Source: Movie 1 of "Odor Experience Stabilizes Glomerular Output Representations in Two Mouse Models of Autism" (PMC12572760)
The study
The authors use wide-field calcium imaging through thinned skull in awake, head-fixed mice to compare olfactory bulb activity in wild-type mice and two autism models (Shank3B+/- and Cntnap2-/-) doing a go/no-go task, in which weak target odors must be recognised within strong background odors.

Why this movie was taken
It is the wild-type example of the basic recording; Movies 2 and 3 show the two mutants. Thy1-GCaMP6f mice express the calcium sensor in mitral and tufted cells, the bulb's output neurons. The single panel is an average of 10 repeats, in 750 ms windows. The paper's processing is fluorescence change relative to the air period before odor, spatially filtered to remove broad signal and fine noise. Printed labels name the odors: by the paper's protocol Background 1 is the variable background (here ethyl butyrate), Background 2 is limonene (both 0.1% of saturated vapor), and the target is ethyl propionate (no-go, 0.025%). Odor onsets are 750 ms apart and the odors overlap. No clock, scale bar or colour key is given; naive or trained state is not stated.

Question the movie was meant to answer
Does the calcium signal across the olfactory bulb change during odor delivery, and if so where and when?

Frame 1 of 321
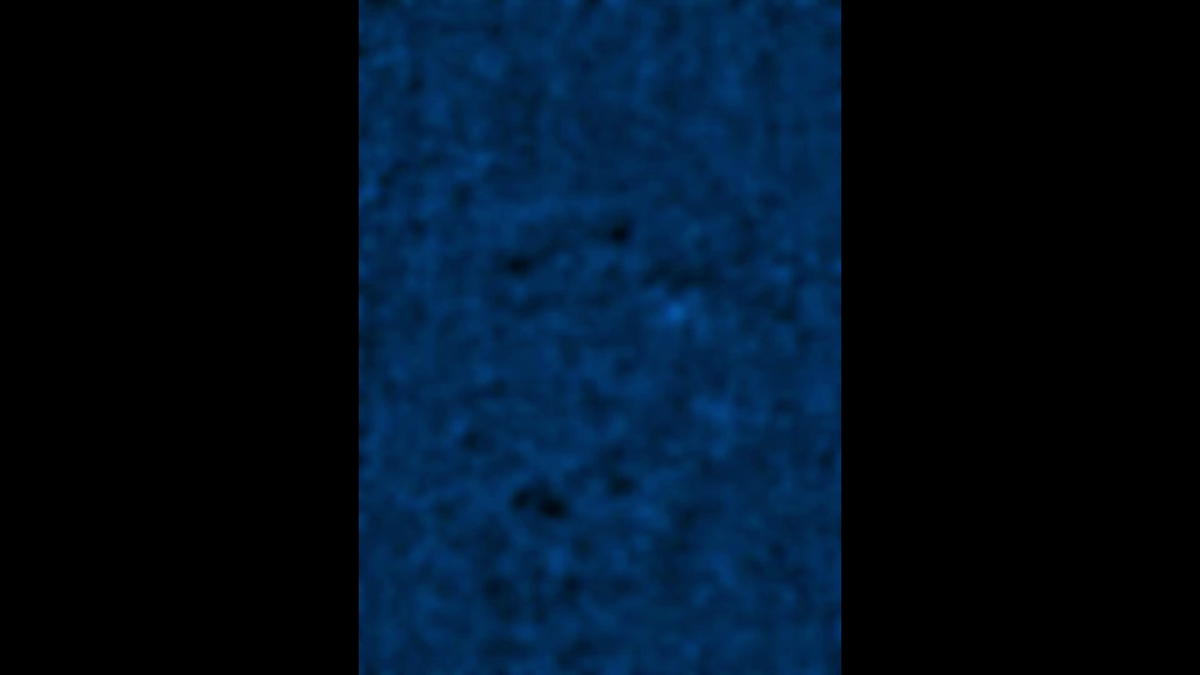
The mitral and tufted cells of this wild-type mouse's olfactory bulb are close to baseline, before any odor label appears. Their GCaMP6f signal is nearly uniform, with only shallow mottling, a few slightly low spots and one faint focus. That focus could be residual activity in a single glomerulus or noise, and one frame cannot separate them.

In the mouse, olfactory sensory neurons that share a receptor send their axons to the same few glomeruli, where they excite the apical tufts of mitral and tufted cells. Each odor therefore recruits its own set of glomeruli, and the output cells carry that pattern to the cortex. Periglomerular and granule cells inhibit these outputs, so an odor can also push calcium below its resting level. Through thinned skull, the signal probably comes mostly from the superficial tufts.

The quiet field does not mean silent neurons: mitral cells fire spontaneously and with breathing, but subtracting the air period and averaging 10 repeats hides activity not locked to the trial.

The experiment will layer ethyl butyrate, limonene and then weak ethyl propionate. The two esters are chemically similar and probably share glomeruli, so the test is whether the faint target adds a distinguishable response to outputs already driven, or adapted, by the backgrounds.

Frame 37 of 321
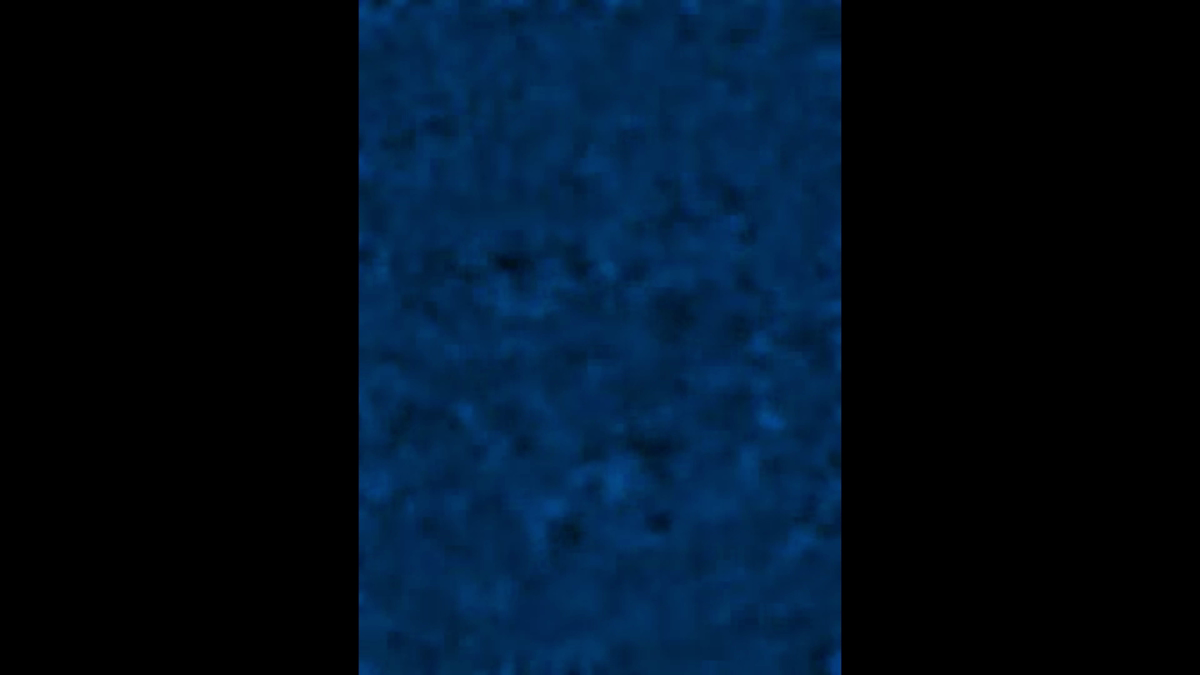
The mitral and tufted cells stay near baseline, with no odor label and no patch of GCaMP6f signal that rises and holds, but they are not entirely still. Around frames 20–24 many glomerulus-sized spots dip together in two separated regions, and the field evens out again by about frame 27. The focus seen at the start fades early, so it was probably noise or a brief fluctuation in one glomerulus.

A joint dip in many spots could be output activity falling between inhalations, since in awake mice each sniff of clean air produces a small response in many glomeruli (PMC3610170). Breathing-related movement or focus change could also dim many spots at once, and no sniff record is shown to separate them.

One small low spot is present throughout, which could be a blood vessel or cells held slightly below their air-period mean. A faint bright focus on the opposite side of the field reappears several times without growing.

This interval sets the noise floor: an odor response should exceed both the flicker and this brief dip, persist in one glomerulus-sized place and follow an odor onset.

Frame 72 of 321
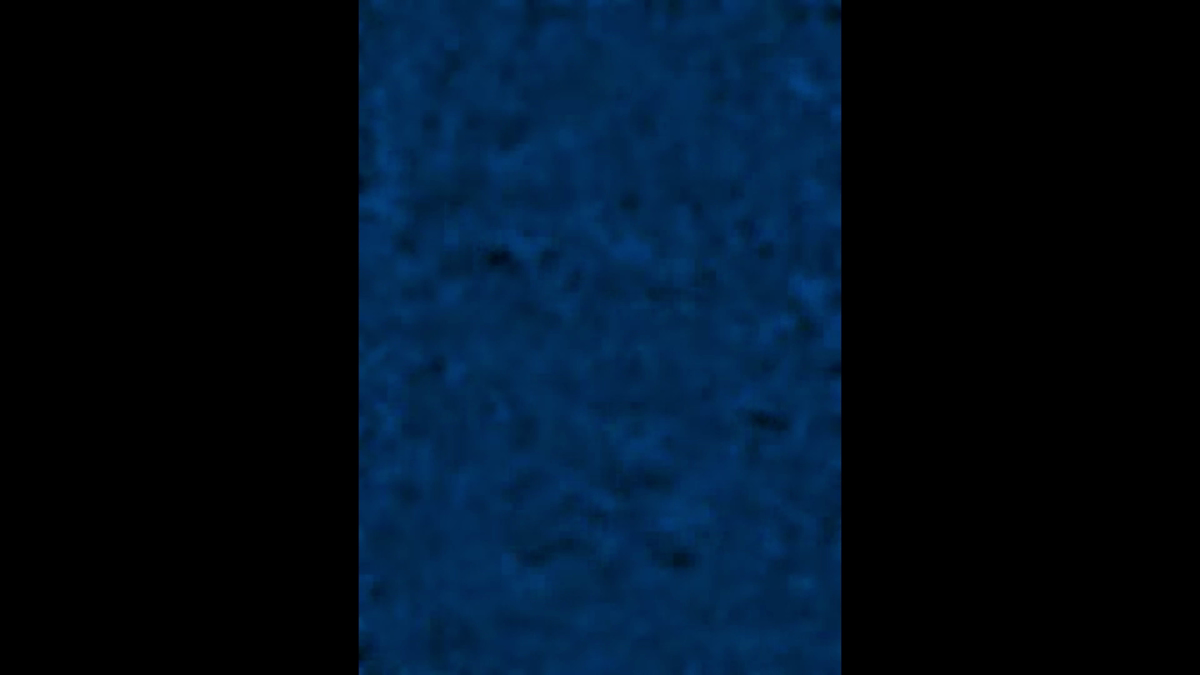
The mitral and tufted cells show one brief, widespread rise in GCaMP6f signal, then return to baseline. It begins on one side at frames 40–41, where a faint focus was already present at frame 37, involves glomerulus-sized foci in two separated regions by 42–43, and is nearly gone by 46–49. Only shallow mottling remains through frame 72.

The rise is largely the reverse of the dip at frames 20–24: the spots that fell then are mostly those that brighten now. A fixed set of glomeruli therefore seems to fluctuate around its air-period mean. With no odor label this is not an odor response; a strong inhalation is a likely cause, because sensory neurons also respond to airflow.

Movement or a focus shift locked to breathing remains a serious alternative. Curved bands appear near the field edge, and the signal falls away within about two images, fast for GCaMP6f. A large event in one of the 10 repeats could also survive averaging.

The recurring low spot outlasts the transient, which favours a fixed feature such as a vessel. A convincing odor response must outlast such a transient.

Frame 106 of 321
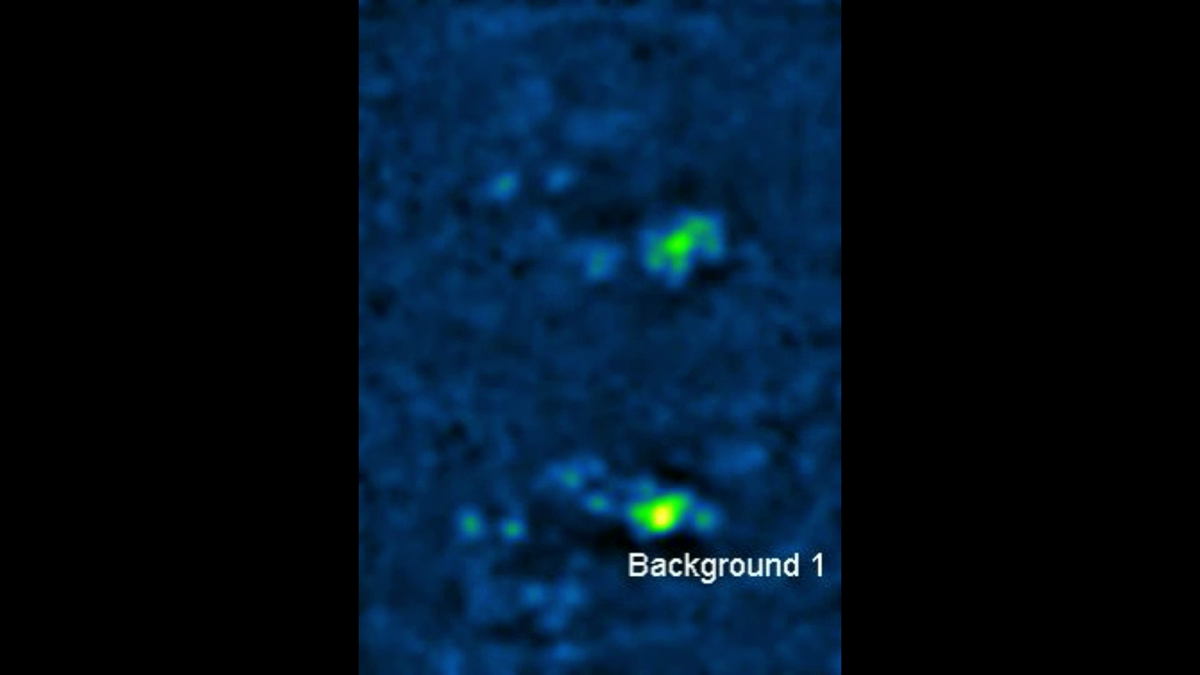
Mitral and tufted cells now respond to ethyl butyrate. GCaMP6f signal rises in discrete glomerulus-sized spots, far above the earlier flicker, while most of the field stays near baseline. Two groups lie roughly mirror-image across a quiet central strip, each with one strong cluster and several weaker spots. They are probably matching glomeruli in the left and right bulbs, since each receptor's axons converge at similar positions on both sides. The strong clusters probably merge several neighbouring glomeruli.

The response lags the label, which appears at frame 85: the main clusters rise out of the noise at frames 100–102, the weak spots at about 104 and the smaller sites beside the clusters at about 106. If the spacing between labels is 750 ms, the first rise comes about 0.35 s after the label. Odor travel, the wait for an inhalation, transduction and the sensor's own rise could all contribute. An abrupt onset in both bulbs fits an inhalation delivering odor to both nostrils, and the short stagger suggests that the most strongly driven outputs cross threshold first.

Dark zones beside the clusters could reflect inhibition of neighbouring outputs, but spatial filtering also creates such surrounds. Persistence is still untested.

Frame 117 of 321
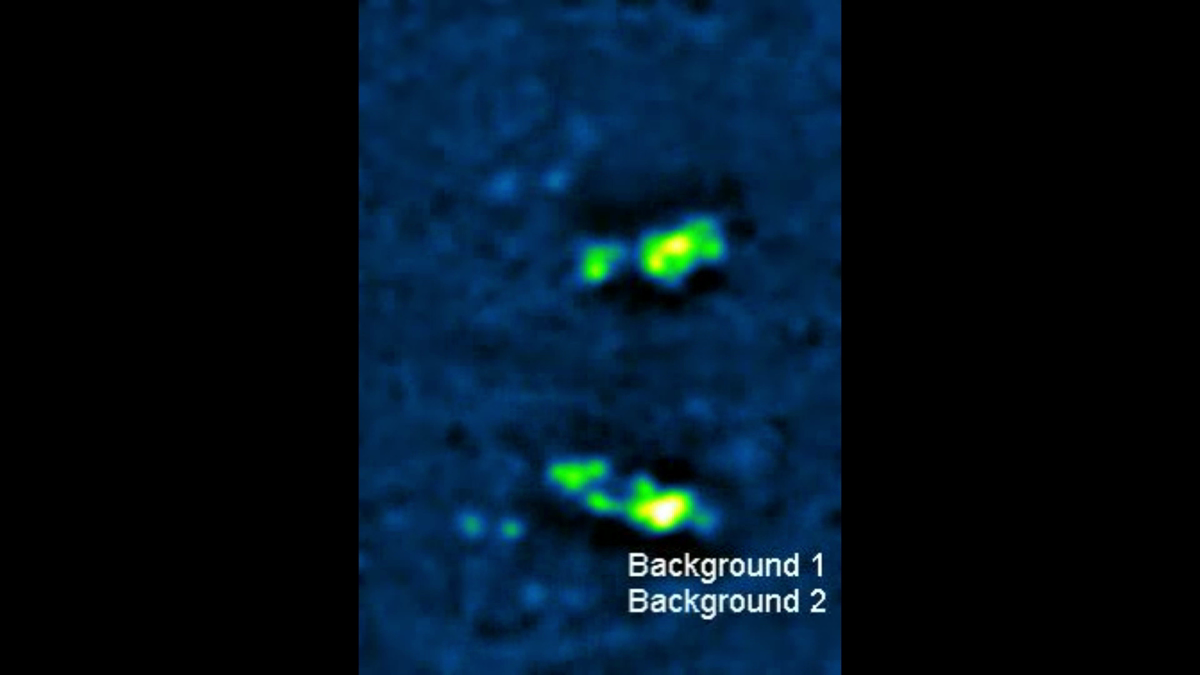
The ethyl butyrate response becomes a sustained pattern, concentrated in a few sets of output cells. GCaMP6f signal climbs steeply to frame 110 and more slowly to about 115, then the strong clusters hold nearly steady through frame 117, passing the persistence test the earlier transient failed. In each bulb, a smaller group beside the main cluster is faint at frame 106 but strong by frame 110. Its matching delay on both sides suggests glomeruli whose receptors are probably less sensitive, or whose output cells are recruited more slowly.

Several weaker glomeruli instead peak around frames 108–110 and fade while the strong ones hold, though one pair persists. The end of the first odor-laden inhalation could explain this, as could receptor adaptation or inhibition from periglomerular and granule cells. The surrounding dark zones spread as the clusters brighten, which fits both lateral inhibition and the spatial filter.

Limonene's label appears only at frame 117, so this pattern precedes it and provides the reference for its effect.

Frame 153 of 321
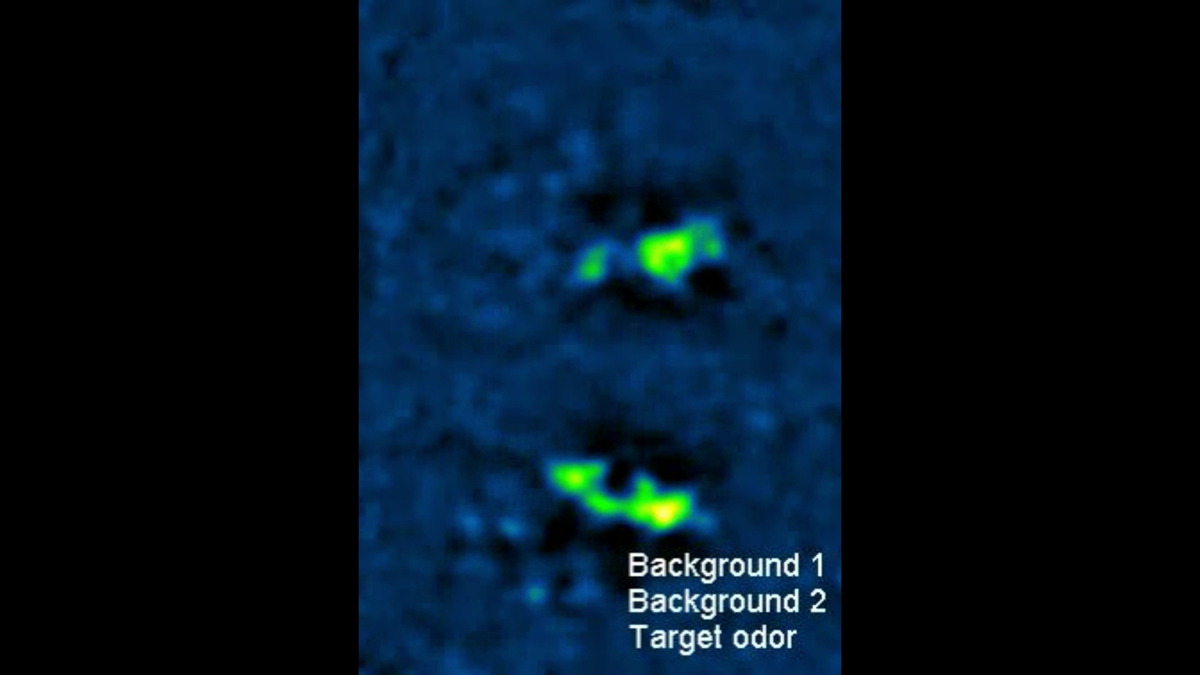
The ethyl butyrate pattern persists after limonene's onset, with no comparably strong new group of glomeruli. Limonene's main glomeruli may lie outside the dorsal view, or it may drive these outputs weakly. In each bulb, the main cluster dips slightly around frame 123, brightens around 134–138 and weakens by 153. That second rise could be limonene arriving, given ethyl butyrate's similar lag, or simply another inhalation.

The smaller strong group brightens in both bulbs, to well above its pre-limonene level by about frames 140–142, whereas the strongest core gains little. Both smaller groups then fall by 153, one further than the other. Limonene could be adding drive there, but slow recruitment by ethyl butyrate would look the same. One weak glomerulus also exceeds its first peak around frame 130. All the weak glomeruli brighten at about 127–132 and fade together to a low near 151, so its gain is not a clean sign of limonene.

The dark zones grow and shrink with the clusters, as a filter surround would, although inhibition scaled to the clusters' activity is not excluded. The darkest pits sit at the display floor, so their depth cannot be read. The target label appears at frame 149, when the decline is already under way, so adaptation, inhibition or a pause between inhalations is likelier than ethyl propionate.

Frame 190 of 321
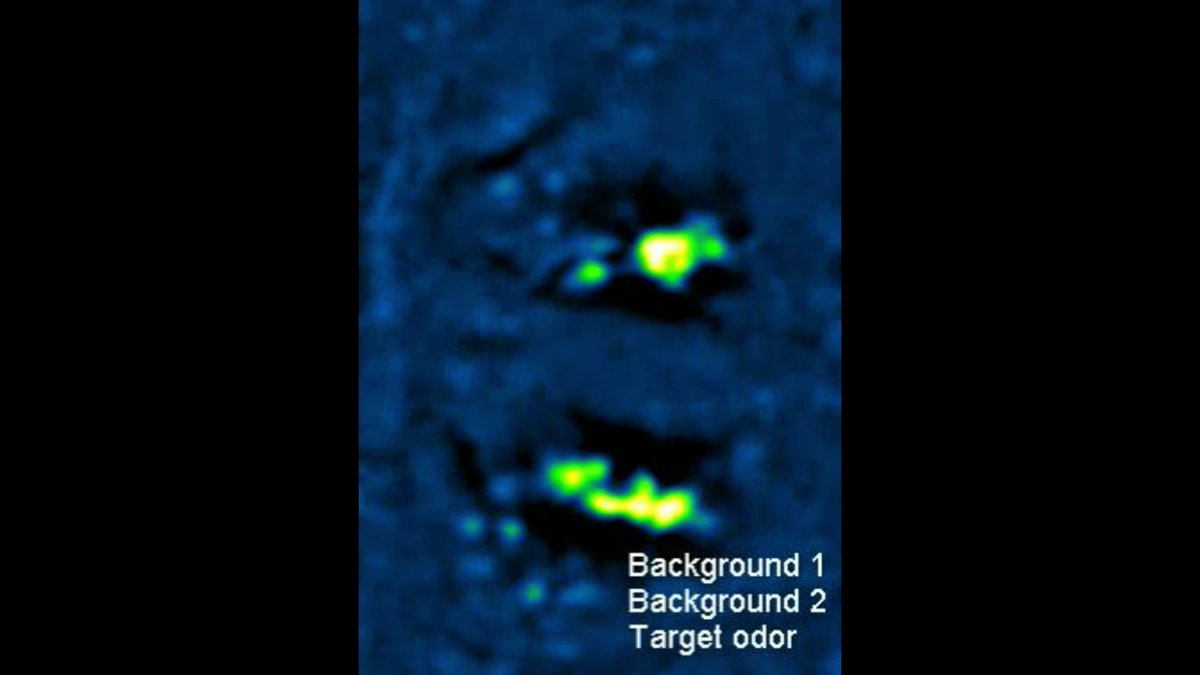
The output cells shift their map after the target label: part of each main cluster strengthens sharply while its neighbours do not. In both bulbs, the part of the main cluster nearer the smaller group starts to climb at about frames 166–170 and roughly doubles its displayed GCaMP6f signal by 184–190. In one bulb this fills in the bridge between the main cluster and the smaller group. The core that ethyl butyrate drove hardest only recovers toward its earlier level.

The climb begins about 0.4 s after the label at frame 149, close to ethyl butyrate's lag. Ethyl propionate therefore probably drives a subset of glomeruli that the other ester drove less, with matching subsets on the two sides. Late limonene input remains possible; a stronger inhalation alone should raise the neighbours as well.

The weak glomeruli in both bulbs recover by frames 157–162, probably too soon for the target, dim near 166 and peak again near 185. Shared waxing and waning suggests inhalation-timed input. One smaller strong group keeps its core but loses the part facing the main cluster, a decline that had begun before the target.

A thin, dark, branching-like streak emerges from about frame 165 and deepens away from the clusters. It looks like a vessel, so delayed blood absorption may also be enlarging the dark zones.

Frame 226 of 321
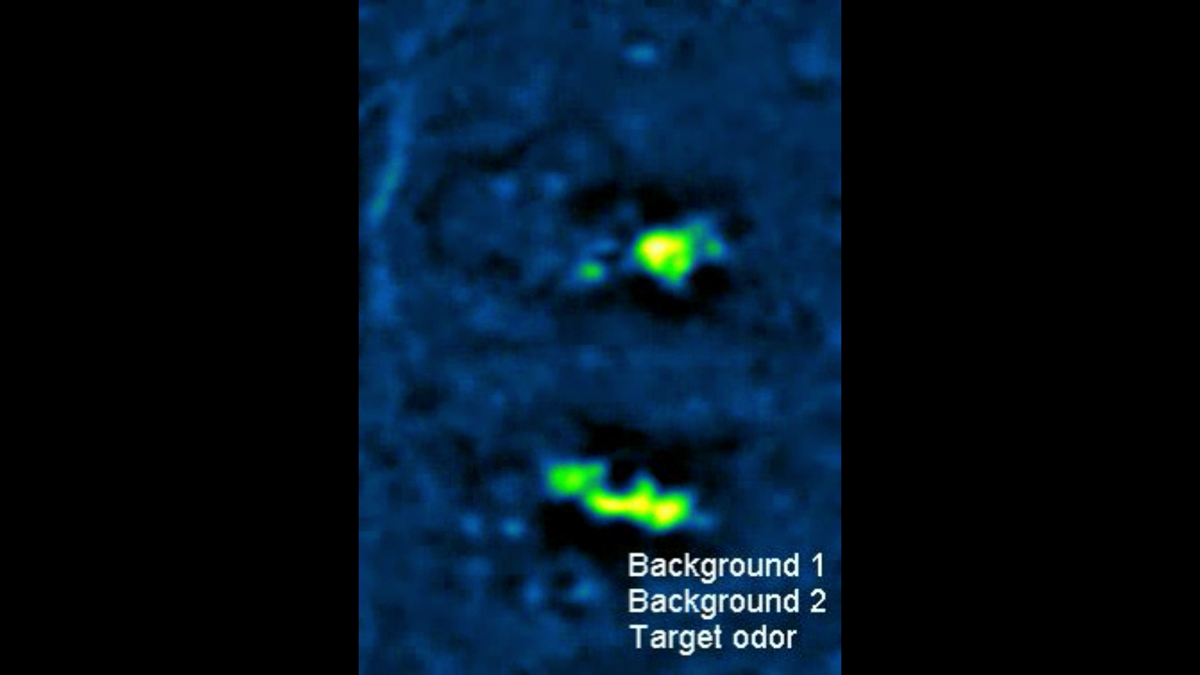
The output cells hold the target-era map near its peak until about frame 196, then their calcium drifts down in swings while all three odors are still labelled. The newly strengthened parts of both main clusters stay prominent, so the shifted map outlasts its peak. By frame 226 the smaller groups and the core that ethyl butyrate drove hardest have lost more, but every strong site stays active. Receptor adaptation and periglomerular or granule-cell inhibition are the likeliest causes of the drift, though shallower sniffing could contribute.

The weak glomeruli in both bulbs dim together at frame 196, recover by 205–211, fade by 215–217 and, after a small rebound near 220, fade again at 224. Most strong sites follow the same swings, about one image (50 ms) later; they change proportionally less because they ride on a high steady signal. This supports inhalation-timed drive reaching strong and weak glomeruli alike.

A faint new spot emerges near one bulb's edge by frame 196. It is brightest when the weak glomeruli dim, so movement or a filter effect is likelier than recruitment by the target.

The vessel-like dark streak thins and the dark zones contract as the clusters weaken, which inhibition, the filter surround or recovering blood absorption could explain. A bright, elongated band strengthens near the field edge; its shape suggests a vessel or tissue movement.

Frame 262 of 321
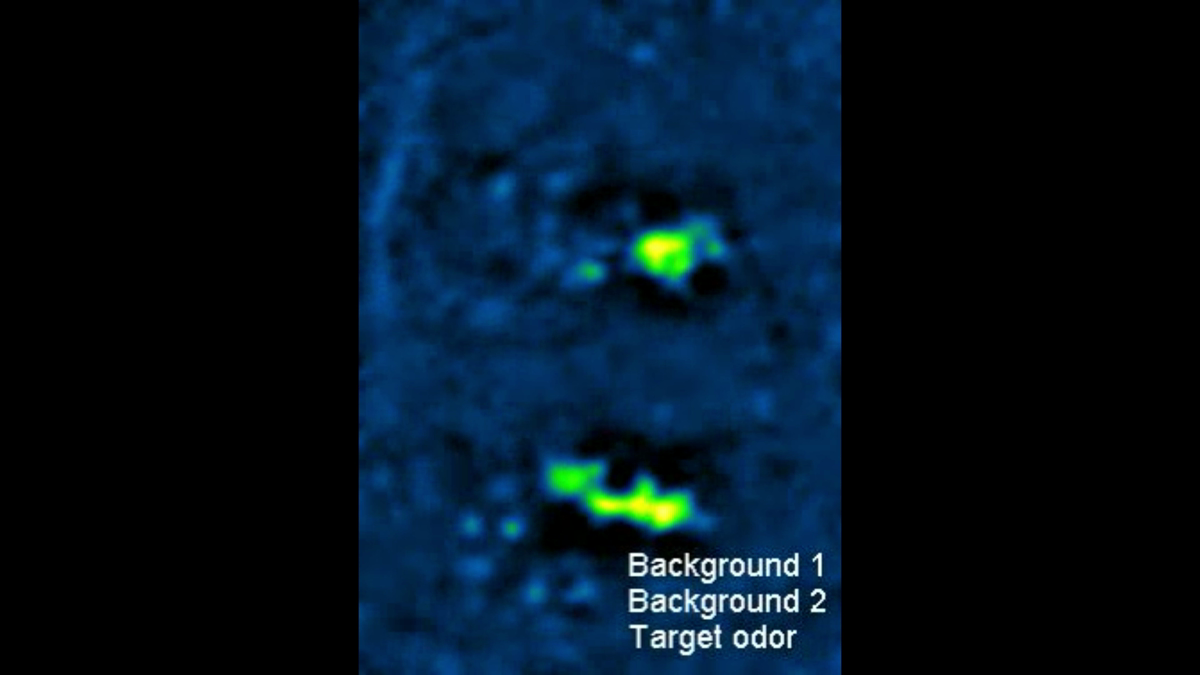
The output cells keep losing calcium slowly, with swings superimposed, and do not settle onto a flat plateau. All three odors remain labelled and every strong site stays active. GCaMP6f signal in both main clusters rebounds to about frame 239, falls to a low near 256–258 and partly recovers by 262, ending somewhat below its frame 226 level. The smaller group does the same in both bulbs, so the swing is shared between the bulbs. Continued receptor drive probably sustains the map while adaptation and inhibition erode it.

The weak glomeruli keep cycling: those in both bulbs brighten by 237, dim at 245, partly recover at 250, dim at 256 and return at 262. With labels 32 frames and 750 ms apart, these cycles last about 0.3 s, within the range of sniffing in awake, head-fixed mice, which averages near 3 Hz (PMC3610170). Because the strong sites join the larger swings, inhalation probably times drive to the whole map. For the rhythm to survive averaging, sniffing must be partly aligned across repeats.

No new strong glomerulus appears, so any late target signal rides on the shared map. The edge band does not follow the weak glomeruli's cycle, consistent with a vessel or tissue movement.

